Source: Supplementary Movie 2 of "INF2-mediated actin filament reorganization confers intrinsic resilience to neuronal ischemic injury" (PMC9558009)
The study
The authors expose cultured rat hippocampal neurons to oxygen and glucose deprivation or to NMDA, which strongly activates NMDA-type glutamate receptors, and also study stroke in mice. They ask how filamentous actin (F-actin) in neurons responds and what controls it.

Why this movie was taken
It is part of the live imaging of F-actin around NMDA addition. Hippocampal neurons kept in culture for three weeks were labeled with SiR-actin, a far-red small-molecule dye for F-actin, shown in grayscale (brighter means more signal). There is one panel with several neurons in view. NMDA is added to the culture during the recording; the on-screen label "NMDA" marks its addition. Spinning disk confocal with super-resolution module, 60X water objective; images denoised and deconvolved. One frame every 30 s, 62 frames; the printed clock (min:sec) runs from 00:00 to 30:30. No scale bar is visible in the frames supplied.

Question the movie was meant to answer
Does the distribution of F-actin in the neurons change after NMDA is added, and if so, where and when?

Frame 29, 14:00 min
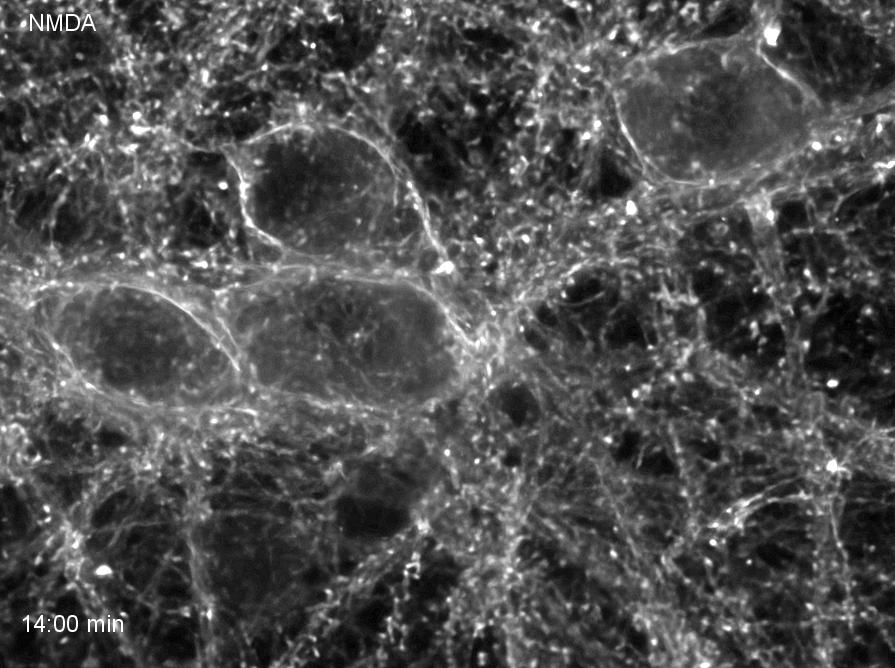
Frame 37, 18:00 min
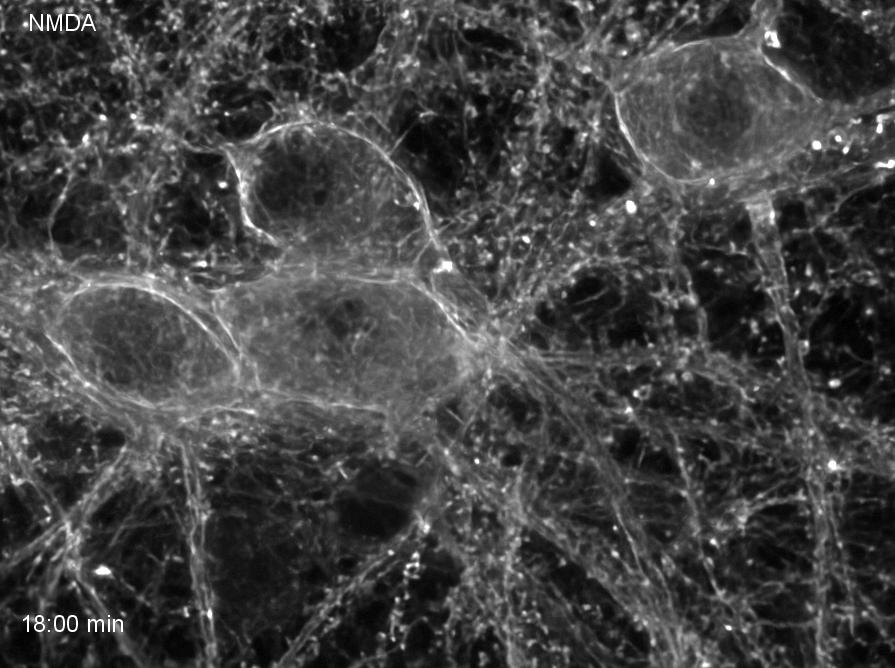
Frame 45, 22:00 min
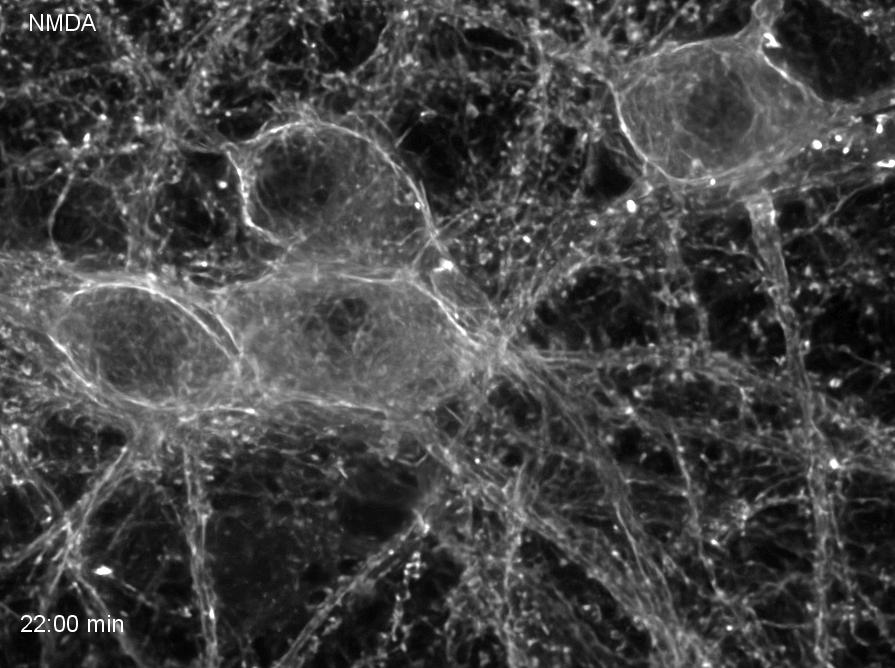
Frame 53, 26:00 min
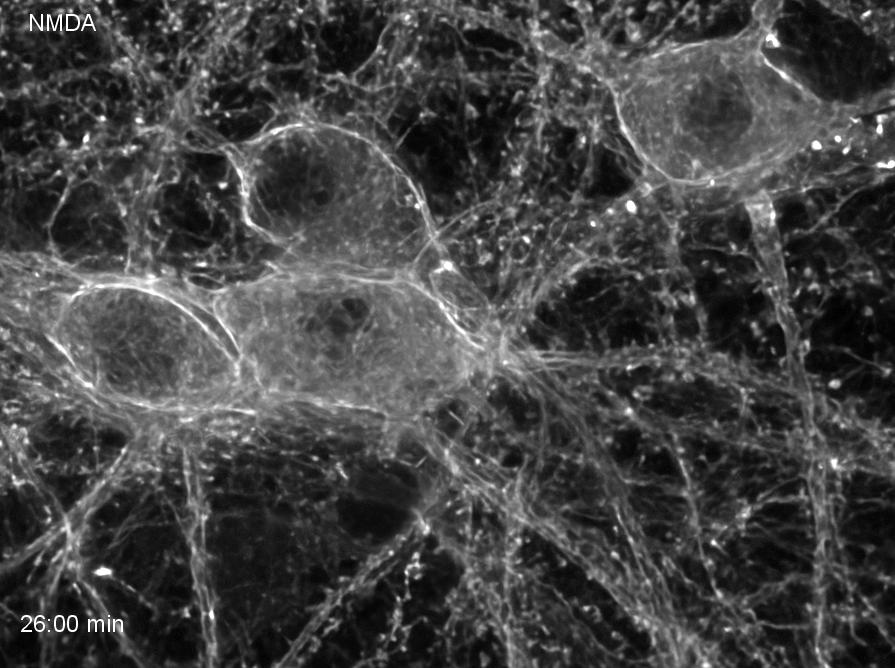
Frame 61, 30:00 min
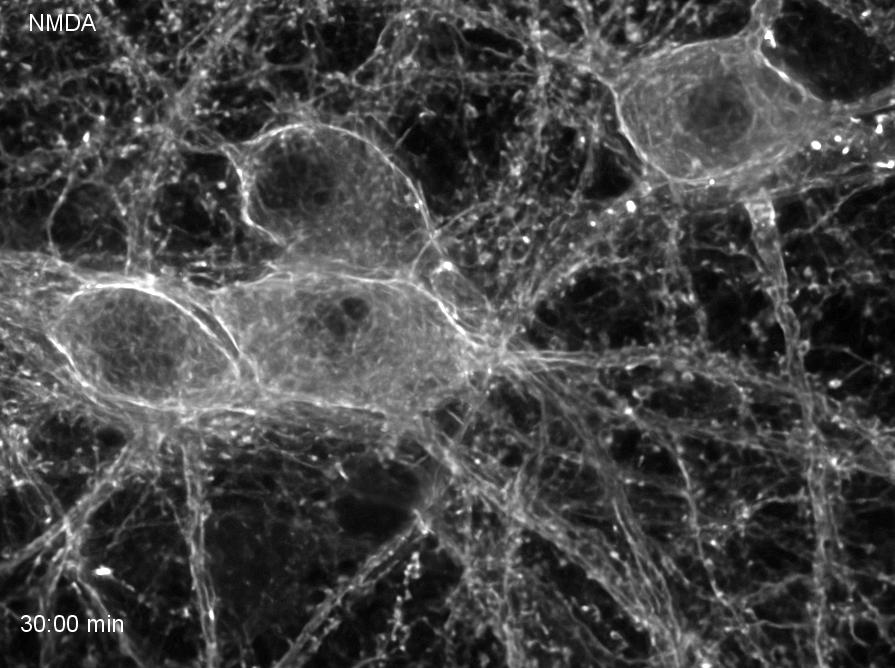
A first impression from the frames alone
The F-actin pattern becomes nearly motionless after the somatic rise. Frames: before NMDA, fine processes and puncta rearrange between frames. From 15:30 to 30:30 single filaments, hooks and puncta can be matched across many minutes, while soma signal still creeps upward. The earlier notes put the pattern correlation at about 0.9 over four minutes, against 0.75 to 0.79 before. Inference: motility and turnover have nearly stopped, through ATP shortage, filament bundling or capping, or loss of monomer to the new filaments. Continued slow gain without rearrangement would fit stabilized filaments. The new focal plane and SiR-actin stabilization are alternatives.

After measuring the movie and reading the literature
Neuronal actin pattern changes slowly after NMDA
Once NMDA has made neurons rebuild their actin skeleton, the visible pattern changes several times more slowly than before in both movies, which fits the source paper's drug test showing very stable new filaments, although a focus or stage change in this movie makes the slowing look sudden and probably larger than it is.

The tests that would settle this do not exist here: there is no untreated movie, no locked-plane stack and no FRAP. What follows is about how fast images change, not how fast actin turns over.

Before NMDA the actin pattern is lively: images four minutes apart correlate at 0.80. During the response it changes faster still. In the last minutes the value is 0.92, and the decay rate has fallen from 0.031 to 0.0066 per minute. Added noise or imposed drift does not alter that. All 42 of 42 tiles slow, 40 of them more than two-fold, including 4 of 4 somata and 6 of 6 neuropil boxes. 'Motionless' is too strong: soma signal climbs and frames 32 and 62 correlate at 0.80.

The first reader's start, frame 29, is wrong. Frames 17-31 change fastest. The drop comes at 31/32, where intensity falls 15%, the section changes and stage drift nearly stops. Frame 32 resembles every earlier frame tested less than frame 31 does, so this is a new plane. I infer a refocus or restart. It makes the sudden onset uninterpretable and probably enlarges the before-after ratio.

Two results still favour a biological part. Inside the new plane, 41 of 42 tiles slow further. And in Movie 1, one neuron with Lifeact, 30 of 35 tiles are slower at the end than just before the response. Overlays there show motile spines replaced by bundles. Against this, Movie 1 had already calmed before its response, 5 of 35 tiles do not slow relative to that, an axon-like process hardly changes, and puncta jitter at short lags does not fall.

The best account, at 0.65, is that reorganization finishes and leaves stable filaments. The source paper already reports this from a stronger test: latrunculin A does not remove them within two hours, and a turnover half-time over about one hour is inferred. It plots no image motion in Figs 1-5, Fig. 8 or the supplements looked at. A dye effect is unlikely: Movie 1 used Lifeact, and jasplakinolide, the parent type of SiR-actin, blocks the response in Fig. 5f. Cofilin rods are absent or rare within 30 minutes of NMDA. ATP shortage is untested. INF2-driven actin reset, which freezes organelles in other cells, is a close relative.

What is left as new is small: slowing in neuropil too, in one field, without a control. An untreated movie at a locked plane would be the first thing to run.

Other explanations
1) Focus/stage drift explains all of it, 0.2. For: drift, plane and intensity break together at 31/32; Movie 1 calms before its response. Against: continued slowing inside the new plane in 41 of 42 tiles, and Movie 1. z drift cannot be measured; the one bead tried was unusable.
2) Turnover of what is imaged (motile spines replaced by static bundles, plus a different section), no change in dynamics of any single structure. For: plain in Movie 1. Against: pixels bright in both periods also slow, but they may be different structures in two planes. Not separable; overlaps the best explanation.
3) SiR-actin (jasplakinolide-type dye) stabilization, 0.05 as main cause. Against: Movie 1 uses Lifeact; the dye was present in the lively baseline; and jasplakinolide itself blocks actinification in Fig. 5f, while actinification proceeds here.
4) ATP shortage or cofilin rods: untested in the movie. Supp. Fig. 9b shows no rods at 5 min and few neurons with rods at 30 min NMDA.
5) Noise or brightness: rejected.

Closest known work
Nearest: PMC9558009 (source, opened): same cells, stimulus and probes; new filaments called highly stable from latrunculin and fixed staining. Left as new: only the image-motion measure and its presence in neuropil tiles.
PMC5140269 (Wales 2016, opened): INF2-driven calcium-mediated actin reset in non-neuronal cells halts lysosome, mitochondrion and ER motion. Same formin; differs in being organelle motion, starting in seconds and reversing in minutes.
PMC6191105 (opened): cofilin-actin rods in ischemia halt local actin-dependent processes; different structure.
PMC8119500 and PMC12684325: search abstracts only.

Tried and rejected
Repeated frames: none. Noise and lateral drift as cause: rejected. Slowing before the plane jump: rejected, change is fastest in frames 17-31. Refocus back to the earlier plane: rejected, frame 32 is less like every earlier frame tested. Bead as z fiducial: unusable. Movie 1 puncta tracking: did not support slowing at short lags; late puncta are few and dim, with link rate 0.54. Searches on glutamate/NMDA and actin motility, OGD, ATP, arrest and SiR-actin found no report of field-wide F-actin stillness; older papers outside PubMed Central could not be checked.

